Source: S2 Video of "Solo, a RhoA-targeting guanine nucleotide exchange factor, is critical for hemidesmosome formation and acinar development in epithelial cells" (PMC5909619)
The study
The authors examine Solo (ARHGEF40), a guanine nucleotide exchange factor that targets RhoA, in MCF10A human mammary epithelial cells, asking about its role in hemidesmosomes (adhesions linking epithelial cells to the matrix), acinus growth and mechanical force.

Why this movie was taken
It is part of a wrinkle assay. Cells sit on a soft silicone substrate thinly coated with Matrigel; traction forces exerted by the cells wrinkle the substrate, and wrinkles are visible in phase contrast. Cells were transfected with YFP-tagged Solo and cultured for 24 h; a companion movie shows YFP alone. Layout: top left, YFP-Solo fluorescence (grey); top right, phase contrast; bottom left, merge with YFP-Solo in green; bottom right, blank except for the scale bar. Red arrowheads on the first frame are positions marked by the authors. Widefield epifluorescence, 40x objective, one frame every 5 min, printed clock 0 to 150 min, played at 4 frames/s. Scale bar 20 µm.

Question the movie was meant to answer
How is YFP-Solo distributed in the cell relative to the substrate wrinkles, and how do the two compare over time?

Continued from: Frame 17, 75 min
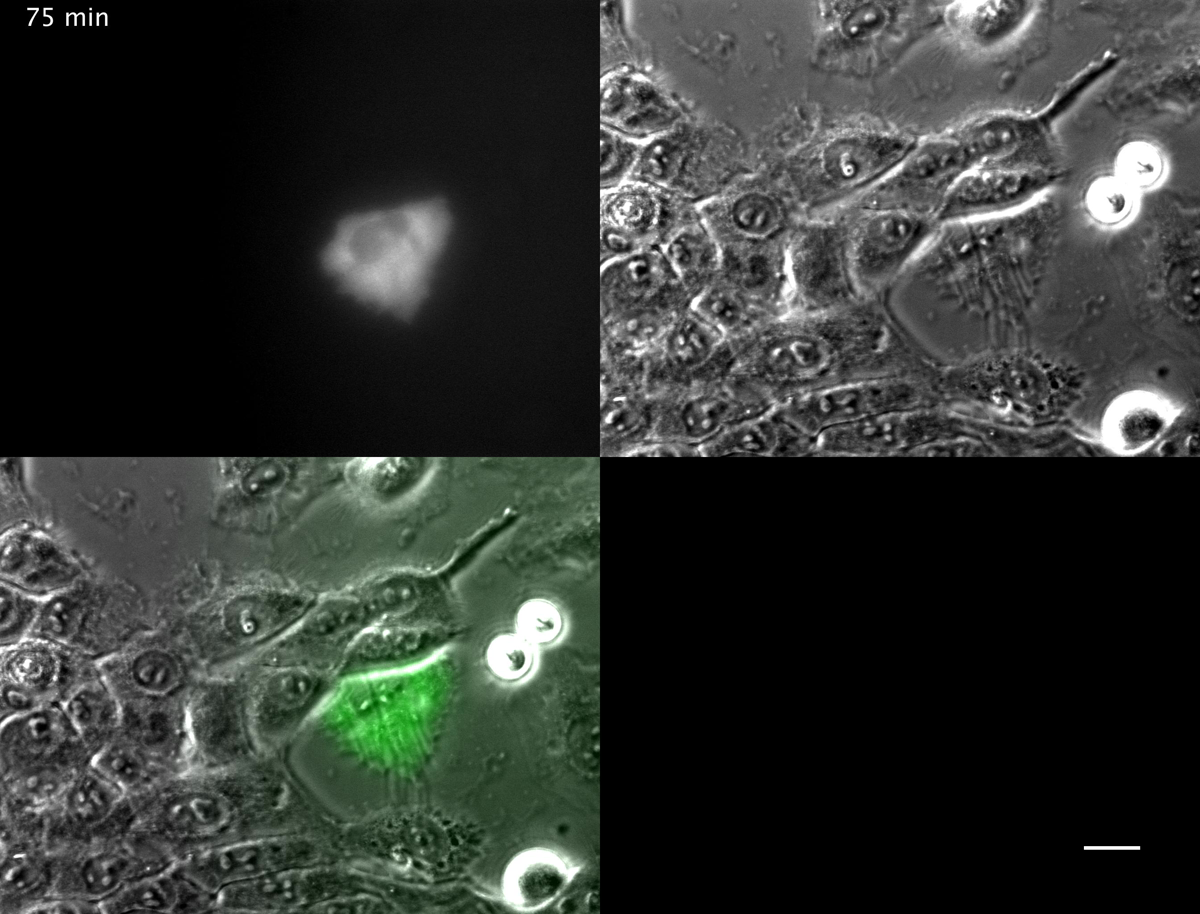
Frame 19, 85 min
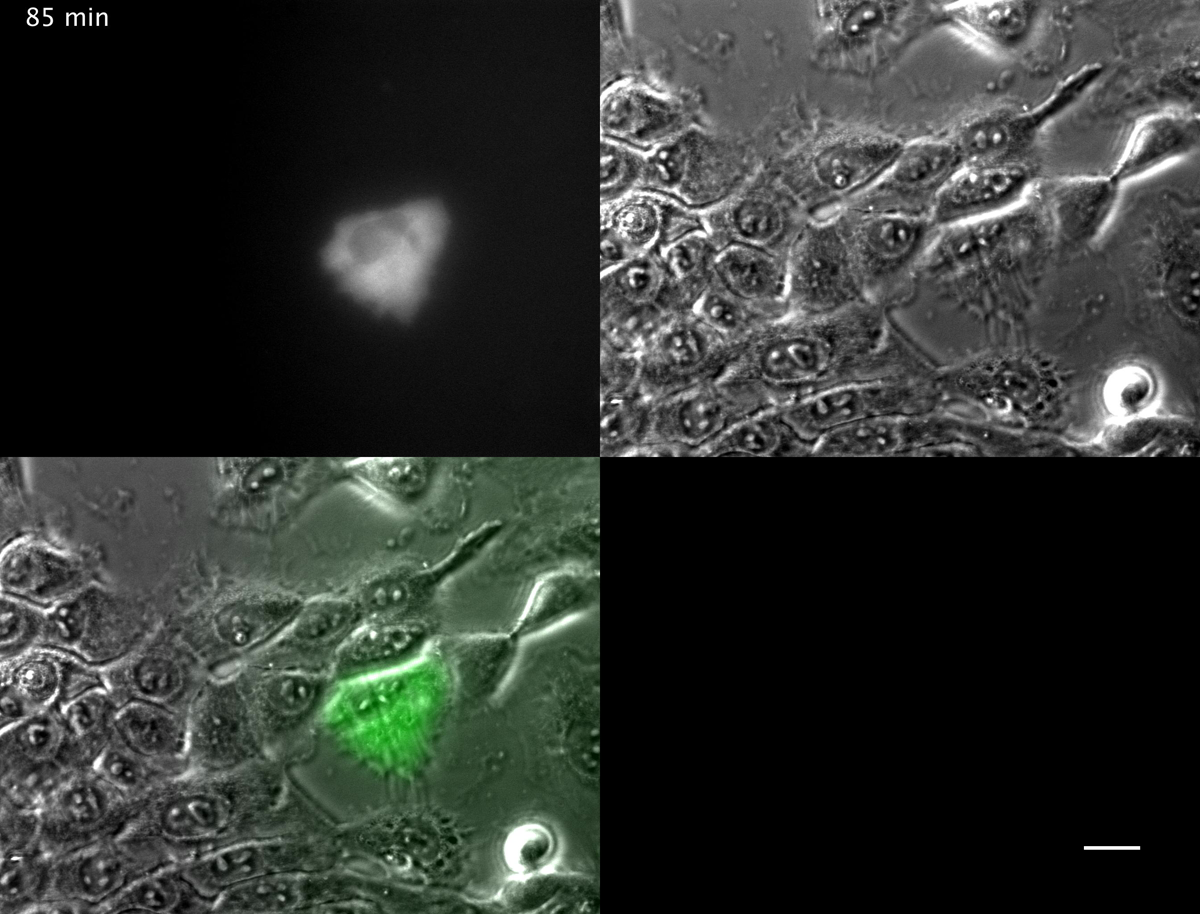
The gap-side daughters leave mitosis by rebuilding adhesion. By 80 min both spheres have flattened, and by 85 min they pull apart into tapered cells joined by a thin neck, probably the intercellular bridge before abscission. Respreading likely combines falling cortical tension, integrin re-engagement and Rac-driven protrusion. One daughter now spreads up to the YFP-Solo cell's gap-facing edge.

The lower-sheet cell pinches into two lobes at 80 min, confirming mitosis. By 85 min one presumed daughter is round while the other appears flattened below it, so they readhere at different rates. The cell across the upper gap flattens without a visible furrow, weakening the case for mitosis there, though the frame cuts it off.

The YFP-Solo cell's folds persist, but those crossing its nuclear region fade and its nucleoli look clearer. Fold contrast falls by nearly a fifth relative to the surrounding sheet, which stays sharp, so traction has probably eased. YFP-Solo keeps its overall level, but its brightest zone now lies below the nucleus instead of at the cell's ends. Solo is therefore gaining in the lower, folded half as the folds weaken, the opposite of what simple recruitment by tension would give; a shift in cell thickness could also produce it.

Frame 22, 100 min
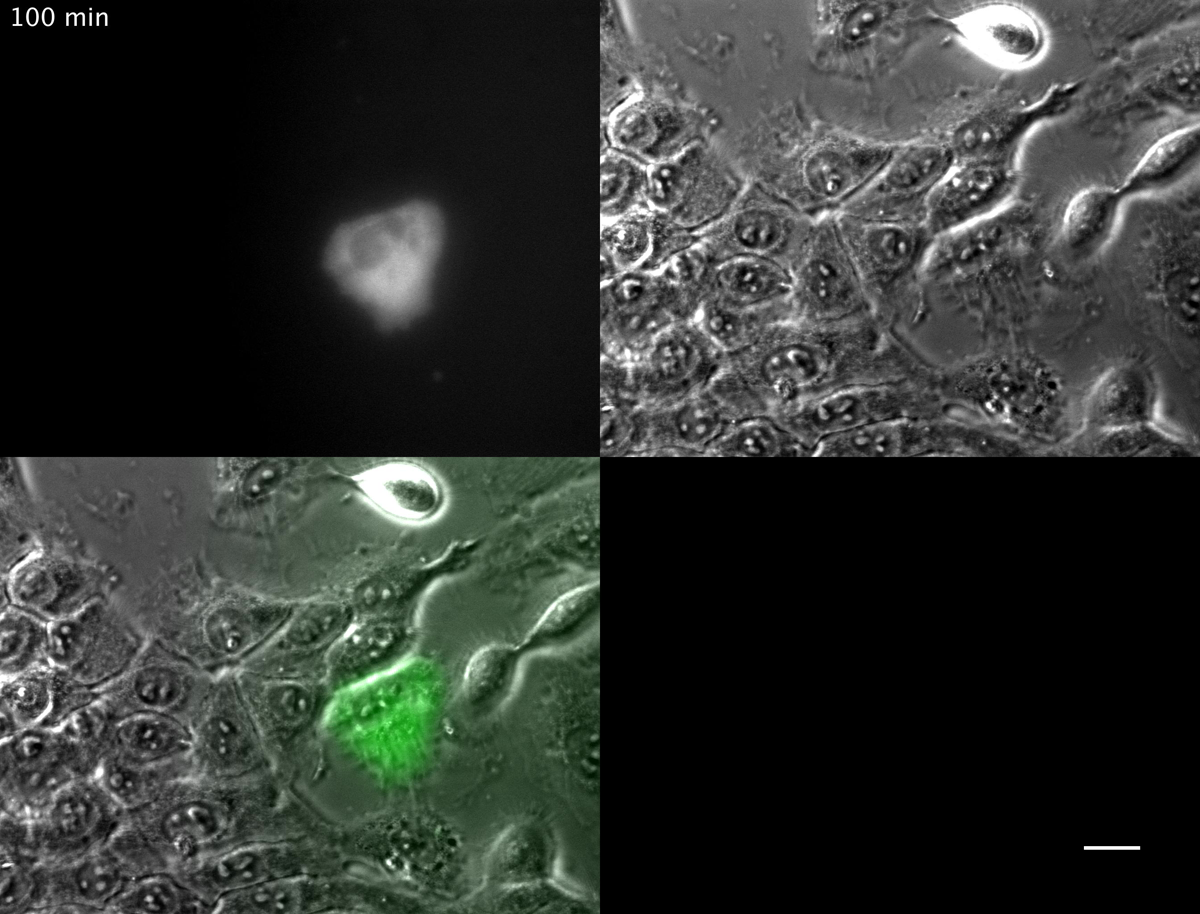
The gap-side daughter beside the YFP-Solo cell gives up its new foothold. By 90 min its edge bows inward, leaving only a thin connection to the sheet; by 95 min that contact is gone and the cell has drawn toward its sister, trailing fine fibres. Its young adhesions were probably too weak to resist cortical contraction. The neck between the sisters survives, so they have not visibly separated.

The round lower-sheet daughter spreads quickly by 90 min, then more slowly into a domed, attached cell. Across the upper gap, the cell that had flattened contracts into a bright teardrop with an attached tail; with no furrow visible, contraction and mitotic entry both remain possible.

The YFP-Solo cell holds its wrinkles through loss of a neighbour, although they are faint by 95–100 min, including those reaching the cell below. The sheet around it stays sharp, so this suggests modest relaxation. The cell is also remodelling: its lower tip squares off by 90 min and then advances about 3 µm by 100 min. YFP-Solo keeps its overall level, fills the advancing tip and stays brightest below the nucleus. Solo and wrinkles still overlap, without visible enrichment along single folds.

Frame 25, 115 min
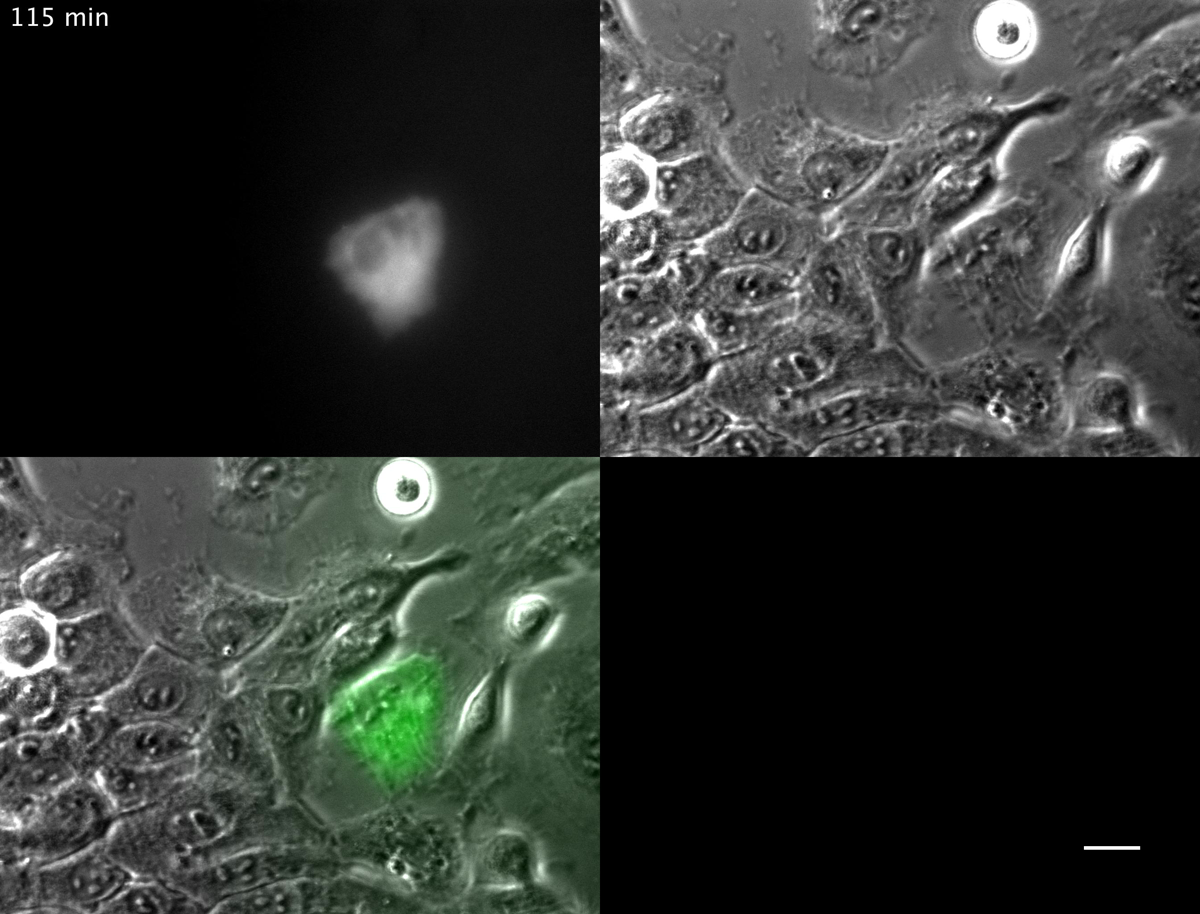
The YFP-Solo cell's grip changes direction while unlabelled cells contract around it. The straight folds that linked it to the cell below are weak at 105 min and hard to follow by 110. By 115 min a pair of long folds instead curves from beneath its gap-facing half toward the tail of the nearest gap-side daughter. The whole field loses some sharpness at 105 min, which explains part of the fading but not the new course. The load has probably shifted toward that side. YFP-Solo keeps its overall level, stays brightest in the lower gap-facing cytoplasm, and leaves the nucleus and several small spots beside it dark; the spots may be vacuoles.

The gap-side daughters behave differently. The farther one spreads briefly at 105 min, then balls up by 115 min; so soon after division this is probably contraction with adhesion loss, not another mitosis. Its sister narrows into a spindle and extends a thin tail along the Solo cell's gap-facing side, ending at the new folds. Their link thins, but abscission is not resolved.

Across the upper gap, the teardrop cell loses its tail by 105 min and becomes a sphere with a dense core. That strengthens the case for mitosis, though a dying, condensed cell could look similar. A cell inside the sheet also rounds up, probably entering mitosis.

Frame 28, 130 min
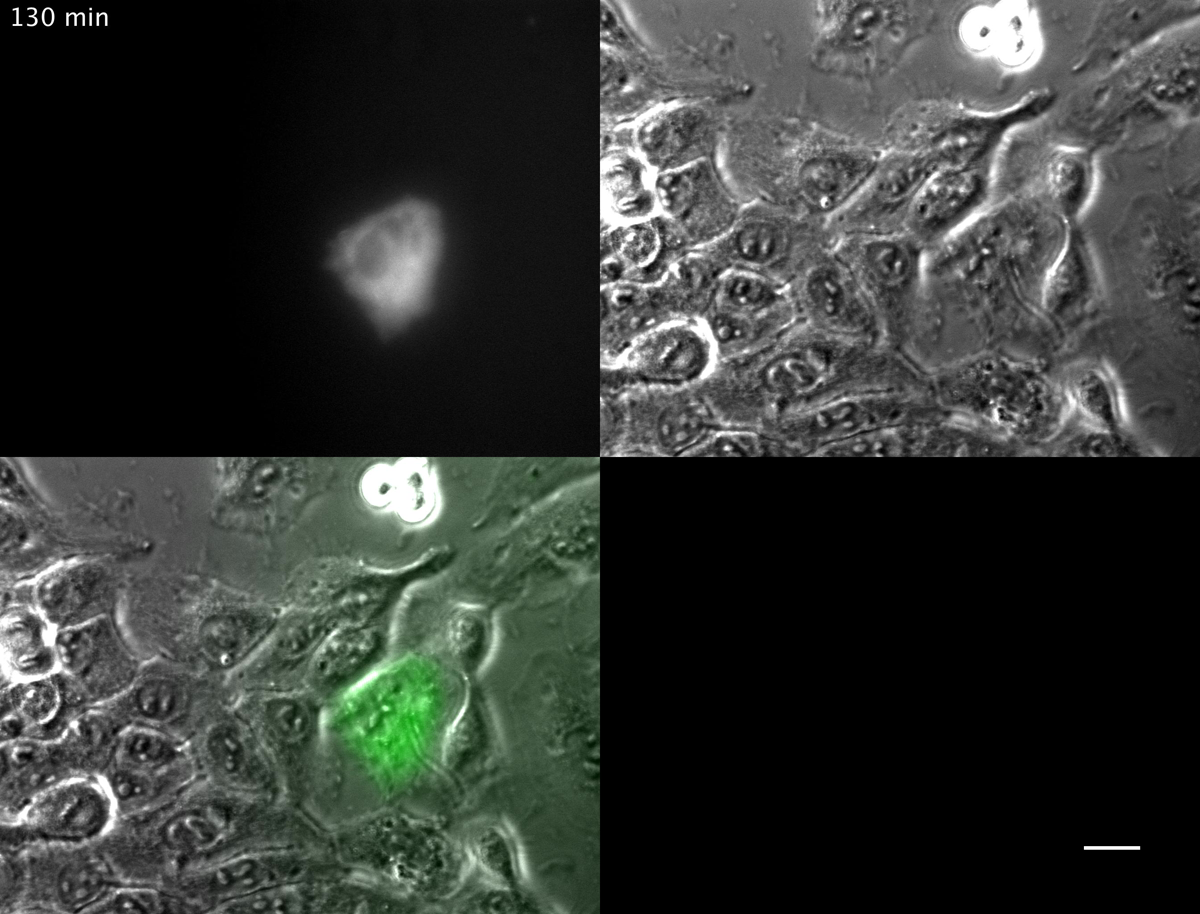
The folds curving out from the YFP-Solo cell toward the gap-side daughter deepen. They sharpen from 120 min and by 125–130 min form long, roughly parallel lines reaching well beyond its margin and bending under the tip of that daughter. Field sharpness recovers slightly at 125 min, but the folds gain more than the rest of the sheet, so real compression of the silicone is likely. Because they run between two cells, the daughter's pull may contribute as much as the Solo cell's. YFP-Solo keeps its level, a dimmer nucleus and its bright gap-facing cytoplasm, which lies over the start of these folds but was already bright there before they strengthened. Changed Solo activity or downstream myosin II could suffice.

The gap-side daughters re-engage. The farther one lowers its dome and by 130 min spreads a thin lamella toward the sheet, while its sister broadens beside the Solo cell. A fine link between them persists.

Across the upper gap, the sphere stays single through 125 min, then splits into about three bright lobes. Division with blebbing, multipolar division or apoptotic fragmentation could each explain this. In the sheet, a cell rounds with sharpened borders from 120 min and shows a central bar by 130, probably a metaphase plate; at the sheet's far side, the cell that rounded earlier shows two separated bands at 130, probably anaphase.

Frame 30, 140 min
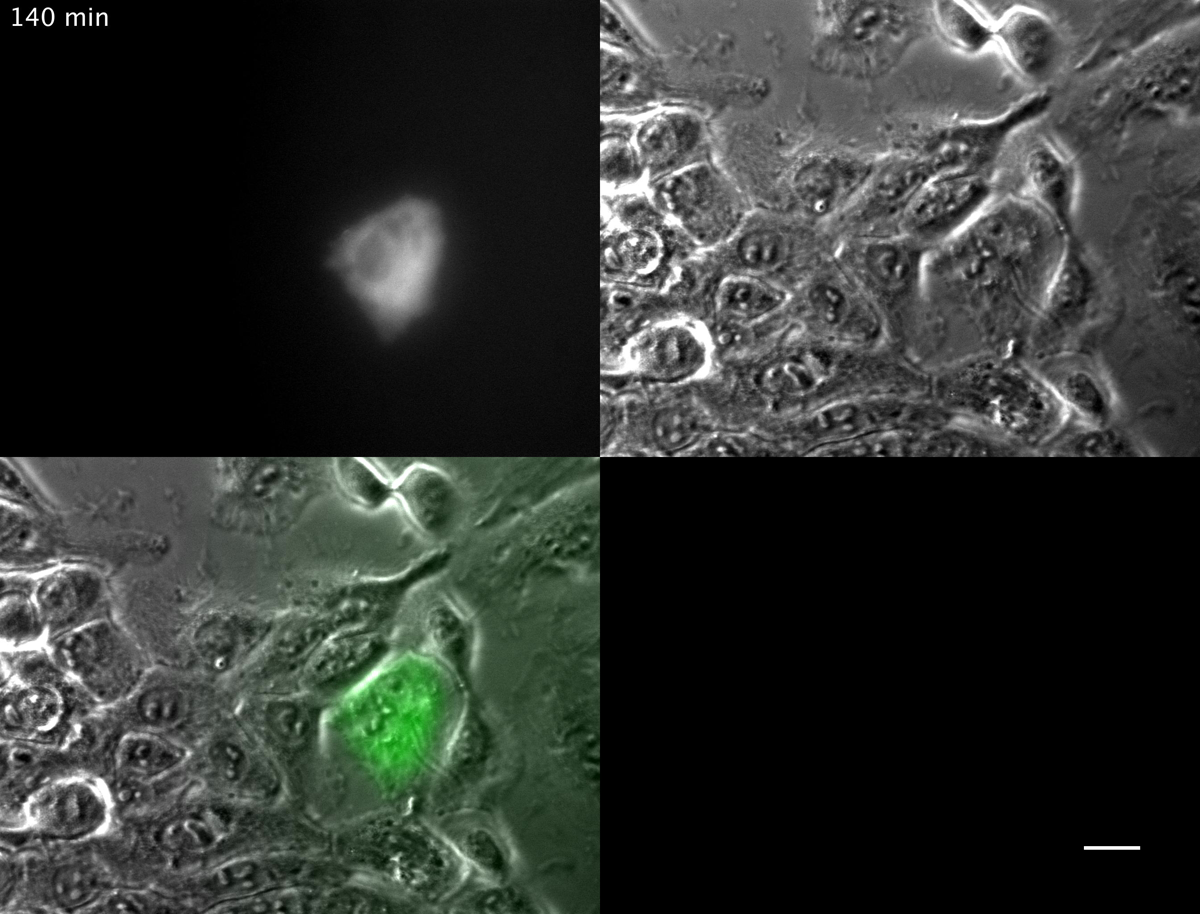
The curved folds between the YFP-Solo cell and the gap-side daughter weaken after holding through 135 min. The long lines are still distinct then, but by 140 min they are shallower and harder to follow, while the Solo cell's nucleoli look clearer. Falling myosin II tension could let the elastic silicone flatten, though a focus shift could add to this. YFP-Solo keeps its level and its bright gap-facing cytoplasm, so wrinkle strength has changed within minutes without a matching step in Solo distribution.

The gap-side daughters flatten as the folds soften. The one beside the Solo cell loses some of its tall, bright edge and spreads outward, so altered pull from this neighbour could contribute to the softening, especially as the folds run beneath its tip.

Across the upper gap, the lobed cell resolves into two flattening daughters by 140 min. That confirms division and makes apoptosis unlikely; the extra lobe was probably a bleb. At the sheet's far side, the cell in anaphase at 130 min forms a bright cleft at 135 min and is two cells by 140 min, completing cytokinesis.

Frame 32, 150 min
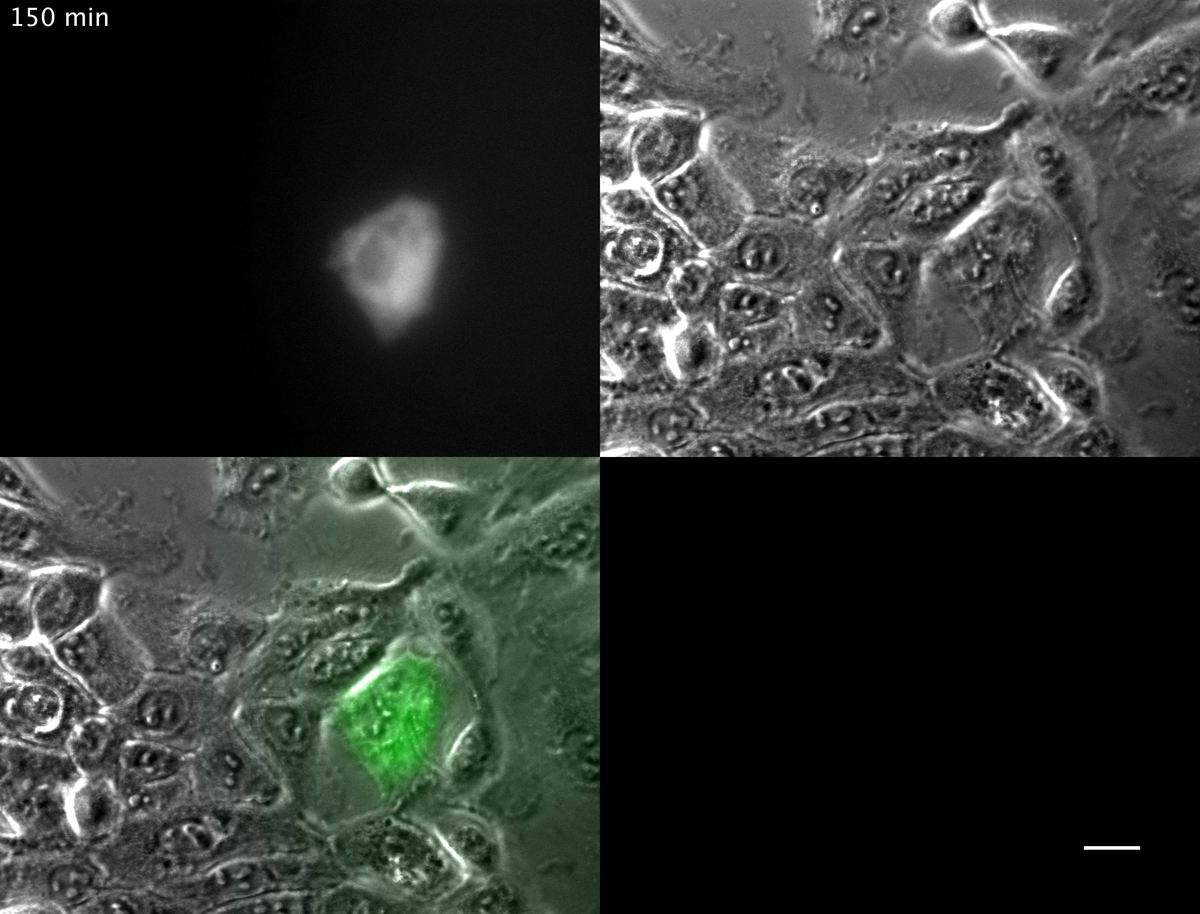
The YFP-Solo cell ends the movie still gripping its substrate. Short parallel folds persist under its gap-facing half, while the longer curved lines beyond its margin remain weaker than at 135 min. Adhesions and myosin II therefore probably still hold a partial load. YFP-Solo is at nearly its starting level but not in its starting place: the patch at the end away from the gap is almost gone, and the lower gap-facing cytoplasm is brightest. That shift was slow and one-way, whereas the folds rose, fell and rose again, so bulk Solo distribution does not track wrinkle strength. Streaks along folds in the merge come from its phase-contrast layer and cannot show that Solo aligns with them.

At the sheet's far side, a rounded cell pulls its chromosome sets about 16 µm apart by 145 min and is two cells with a bright cleft by 150 min. Such rapid furrowing fits a contractile ring.

The gap-side sisters diverge: one flattens beside the Solo cell's upper end, while the other, having spread, contracts into a bright-edged oval along its flank; a thin link remains. Across the upper gap, one new daughter spreads while its sister stays compact.

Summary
An epithelial cell pulls on its matrix when RhoA, through ROCK and formins, drives myosin II contraction and actin bundling; integrin adhesions pass the load on, and soft silicone folds under compression. Solo activates RhoA, and in MCF10A cells added Solo doubled active RhoA (PMC12152665), so it could tune this pull, though RhoA activity was not imaged. The YFP-Solo cell kept its area for 150 min while its lower tip advanced about 12 µm. Its folds were straight and steady at first, strengthened at 50–60 min, stayed strong to 75 and weakened at 85–115. Folds to the cell below were lost by about 110, and from 115 long folds curved toward the gap-side daughter instead, strong at 125–135 and weaker at 140–150. Traction probably rose, fell and changed direction, although focus contributed after 105. YFP-Solo kept its total level within about 7% but slowly moved from two bright patches at the cell's ends to the lower gap-facing cytoplasm. Cells without detectable YFP were more dynamic: the gap-side neighbour retracted (20–45 min), rounded and divided by 75 min, and its daughters spread, retracted and spread again. Other cells divided at 60–70, 80–85, about 130–140 and 145–150 min.

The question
The movie answers partly. YFP-Solo fills the cytoplasm of the cell over the folds, so the two overlap for all 150 min. The authors' arrowheads at 0 min suggest local alignment, but the movie does not resolve it: the merge simply adds phase contrast to YFP, so its streaks are the folds themselves, and fine texture in YFP alone does not match the folds. Haze could hide weak alignment. Over time the two differ. Folds strengthened, weakened and turned within minutes, while Solo drifted one way over more than an hour and gained in the folded half partly while the folds weakened. Bulk Solo therefore does not track wrinkle strength; local coupling remains possible and causation is untested. In the companion movie, YFP alone also fills the nucleus, and fine folds form there too, including beneath unlabelled cells, so wrinkling does not require added Solo.

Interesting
1. The YFP-Solo cell's margin forms small teeth near fold ends (45–75 min). Adhesions might pin the edge there, or the folded substrate might distort it. Confidence is moderate for the shape, low for the cause. TIRF or confocal imaging of YFP-Solo with paxillin, integrin β4 and keratin, plus a membrane marker, would test this.

2. YFP-Solo's bright end patches fade while the lower cytoplasm gains. Keratin or organelles carrying Solo might move with the advancing tip, or the cell might simply thicken there. Confidence is high for the shift, low for the cause. A second cytosolic fluorophore would correct for thickness, and GEF-dead Solo with and without ROCK inhibition would test whether activity matters.

3. The folds turn toward the gap-side daughter as its tail arrives (115 min), and the sisters seem linked from 85 to 150 min while one or the other retracts. The daughter may add traction, and mutual pulling could delay abscission, though the link may be only a retraction fibre. Confidence is moderate for the timing, low for the cause. Laser cutting the tail or link would test whether either carries tension; CEP55 imaging would identify a midbody.

